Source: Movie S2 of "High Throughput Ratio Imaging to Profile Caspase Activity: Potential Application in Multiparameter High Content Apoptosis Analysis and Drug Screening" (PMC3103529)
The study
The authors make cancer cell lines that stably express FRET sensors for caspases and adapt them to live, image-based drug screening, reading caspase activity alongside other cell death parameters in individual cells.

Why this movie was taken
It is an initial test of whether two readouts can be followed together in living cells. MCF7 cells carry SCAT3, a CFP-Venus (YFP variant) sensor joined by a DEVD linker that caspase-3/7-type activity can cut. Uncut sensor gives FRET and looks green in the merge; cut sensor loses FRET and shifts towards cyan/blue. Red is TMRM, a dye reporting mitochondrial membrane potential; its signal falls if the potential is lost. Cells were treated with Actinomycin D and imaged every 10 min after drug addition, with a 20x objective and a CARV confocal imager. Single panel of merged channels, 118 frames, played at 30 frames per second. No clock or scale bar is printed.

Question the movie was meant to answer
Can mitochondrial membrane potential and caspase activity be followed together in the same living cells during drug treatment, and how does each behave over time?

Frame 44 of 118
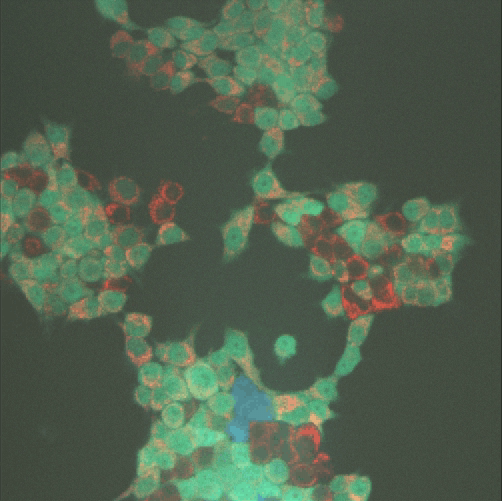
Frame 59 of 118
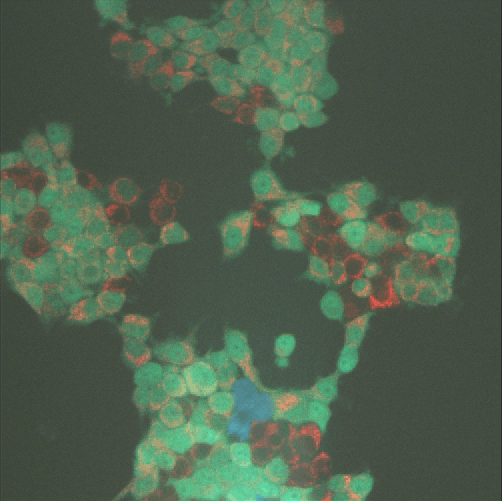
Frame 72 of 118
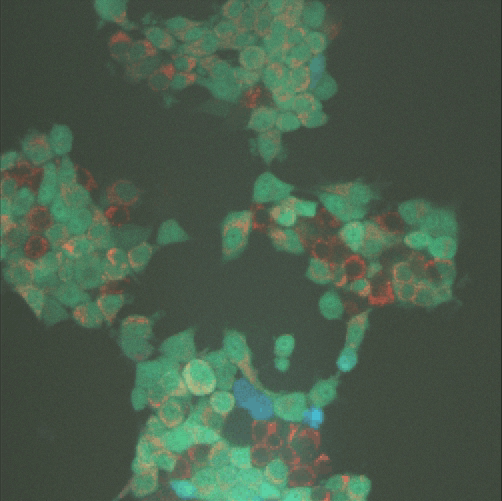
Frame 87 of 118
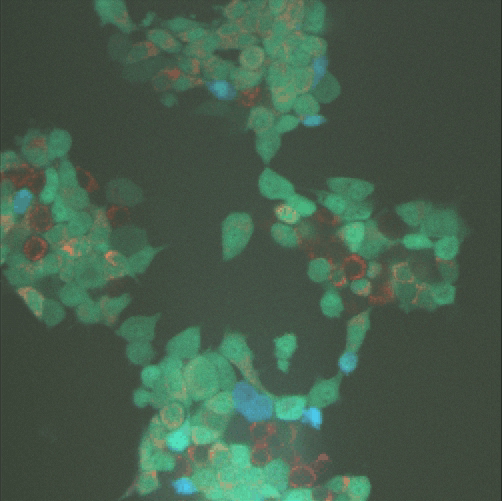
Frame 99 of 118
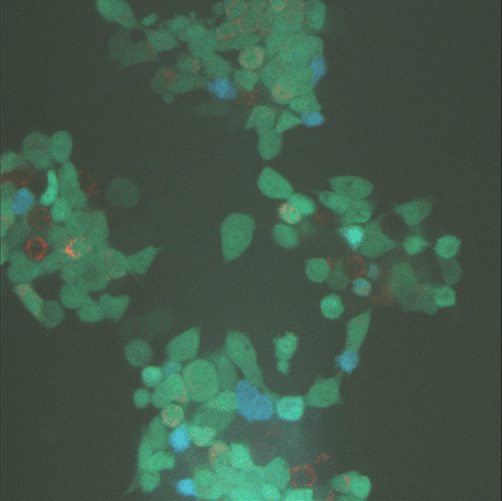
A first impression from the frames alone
Cells polarised until conversion cleave SCAT3 fast; most long-depolarised cells cleave slowly or not at all. Seen: two cells that keep TMRM to the end shift to low FRET within roughly 30-40 minutes as TMRM fades. The right-bridge cell, depolarised hours earlier, shifts slowly, and the rounded margin cell, depolarised by about frame 58, stays mostly high-FRET to frame 117. The corner cell is a partial exception: depolarised about an hour, then fast. Known: apoptosome assembly needs dATP/ATP, and XIAP restrains active caspase-7. Inference: the interval between loss of potential and caspase activation may decide whether execution completes, with energy failure diverting late cells to lysis. Few cells, and masking of TMRM by bright SCAT3, keep this a hypothesis.

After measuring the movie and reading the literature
Long-delayed caspase activation was slow in few cells
In one movie of drug-treated breast cancer cells, all 3 measured cells that began cutting a death-enzyme sensor more than three hours after their mitochondria lost charge did so slowly, against 1 of 7 that began within two hours, but one further cell was slow while still charged and the cause was not tested.

Three tests that the claim needs are missing: a count of every cell in separate channels, a repeat movie with TMRM, and a readout of ATP or cytochrome c. An automatic whole-field attempt gave the opposite sign (+0.66, n=16), but it merged crowded cells, so I set it aside. What follows rests on 18 hand-chosen cells.

Actinomycin D kills MCF7 cells unevenly. The first reader proposed that cells keeping mitochondrial potential until caspase activation cut the sensor fast, while most long-depolarised cells cut slowly or not at all.

The named cells mostly look as described. The patch-side cell loses TMRM and converts within a few frames. The upper-bridge cell keeps TMRM to about frame 111 and converts in 4 frames. The isolated right-bridge cell loses TMRM at frames 42-44, starts at 66 and needs 11 frames. The margin cell loses TMRM near frame 55 and never converts. The triangular cell is slow, but its TMRM cannot be read.

Among ten cells with readable TMRM times, 6 of 7 with delays up to 110 minutes were fast; 0 of 3 with delays of 190 minutes or more were. Four of the fast cells had been depolarised for 70-110 minutes, so early depolarisation alone does not slow cleavage. Delay and rate correlate at -0.78 (p=0.008), but without the three long-delay cells at only -0.45 (p=0.31). One cell keeps TMRM while converting, yet is slow. Adding it gives -0.58 to -0.67; adding the triangular cell too removes significance.

So slow or absent cleavage after a long delay is seen in 4 of 4 cells, while 'polarised means fast' holds in 2 of 3. Energy failure is untested. Weak activation that is both late and slow is simpler, and equally untested; MCF7 cells lack caspase-3, which is established knowledge. Movie S1, without TMRM, also shows fast and slow regions, though these were not checked one by one.

The paper says only that both signals can be followed visually. Figure S2 shows three time points and no rates. Its 'sudden' and 'gradual' groups are drugs. In HeLa cells potential loss and caspase activation begin almost together, with ATP falling afterwards. The same laboratory later described cells losing the probe without conversion, and nucleotide loss weakens caspase activation in cell-free work. What is left as new is a delay-rate relation in ten cells with one clear exception. The original channels, cell by cell, would decide whether it holds; an ATP sensor and tagged cytochrome c would be needed for cause.

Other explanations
1. Measurement and selection (about 20%): few chosen cells, hand-read TMRM, TMRM masked by sensor in the merge, late cells cut off by the end of the movie, and weak ratio rises in O and P from rounding, acidification or haze (O lies beside the haze). For: K and J remove significance; the automatic attempt had the opposite sign. Against: C is isolated, with clear TMRM loss and a slow, large conversion; jitter and leave-one-out keep the sign.
2. Energy failure (about 15%): long depolarisation lowers ATP, weakens the apoptosome and diverts cells to lysis. For: the 3 slowest measured-delay cells have the longest delays. Against: 4 cells fast after 70-110 min of depolarisation; K slow while polarised. No ATP readout, so untested. PMC7556867 reports ATP falling after caspase-3 activation, in HeLa with another stimulus.
3. Unrelated events (about 15%): TMRM loss is non-apoptotic (drug, light or dye loss) in slow cells, and weak caspase activity follows separately. For: TMRM is nearly gone from the whole field by f117 (frames supplied; Fig S2) while 12.8% of sensor area is strongly converted. Against: loss is abrupt and asynchronous in several cells. No untreated TMRM movie exists to test it.
4. Sensor load slows cleavage: no support, brightness vs slope 0.09.

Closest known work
Nearest opened: PMC7556867, SCAT3.1 plus TMRE in single HeLa cells: caspase-3 activation begins almost together with potential loss; ATP falls afterwards; its introduction cites ATP depletion switching apoptosis to necrosis. Same: sensor, dye type, single cells; matches the short-delay cells. Differs: HeLa, anti-FAS; passages read do not relate delay to cleavage rate. Left as new: only the delay-rate relation, seen here in 10 cells.
PMC5253725 (opened): same laboratory; some cells lose the probe without ratio change (primary necrosis). Differs: no potential timing or cleavage rate.
PMC3029307 (opened): loss of nucleotides makes caspase activation inefficient. Same: proposed mechanism. Differs: cell-free.
PMC2831829 (opened): model of effector caspase activation after MOMP with XIAP. It lists Rehm 2002 (single-cell FRET, role of caspase-3), Rehm 2006 (XIAP) and Waterhouse 2001 (potential kept after MOMP); I know these by title only.
PMC1570423 (Rehm 2006): tried, not in the collection.
PMC4352766 (abstract only): minority MOMP gives limited caspase activation.

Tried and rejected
Drift and spliced frames: registration shift 0-0.2 px in the sampled pairs, frame differences steady; only the last two frames are identical. Field ratio drift: measured and subtracted. Sensor brightness: no relation (0.09). TMRM-loss time alone: no relation (-0.05). Automatic segmentation: opposite sign (+0.66), set aside for merged cells and late fading. Cells F, H, I, J left out because their own TMRM could not be separated; K left out of the main figure because its TMRM end is uncertain, then added as a test, which weakened the result. Not run: whole-field tracking in separate channels (not supplied), untreated control, replicate movie. No tool calls remain.

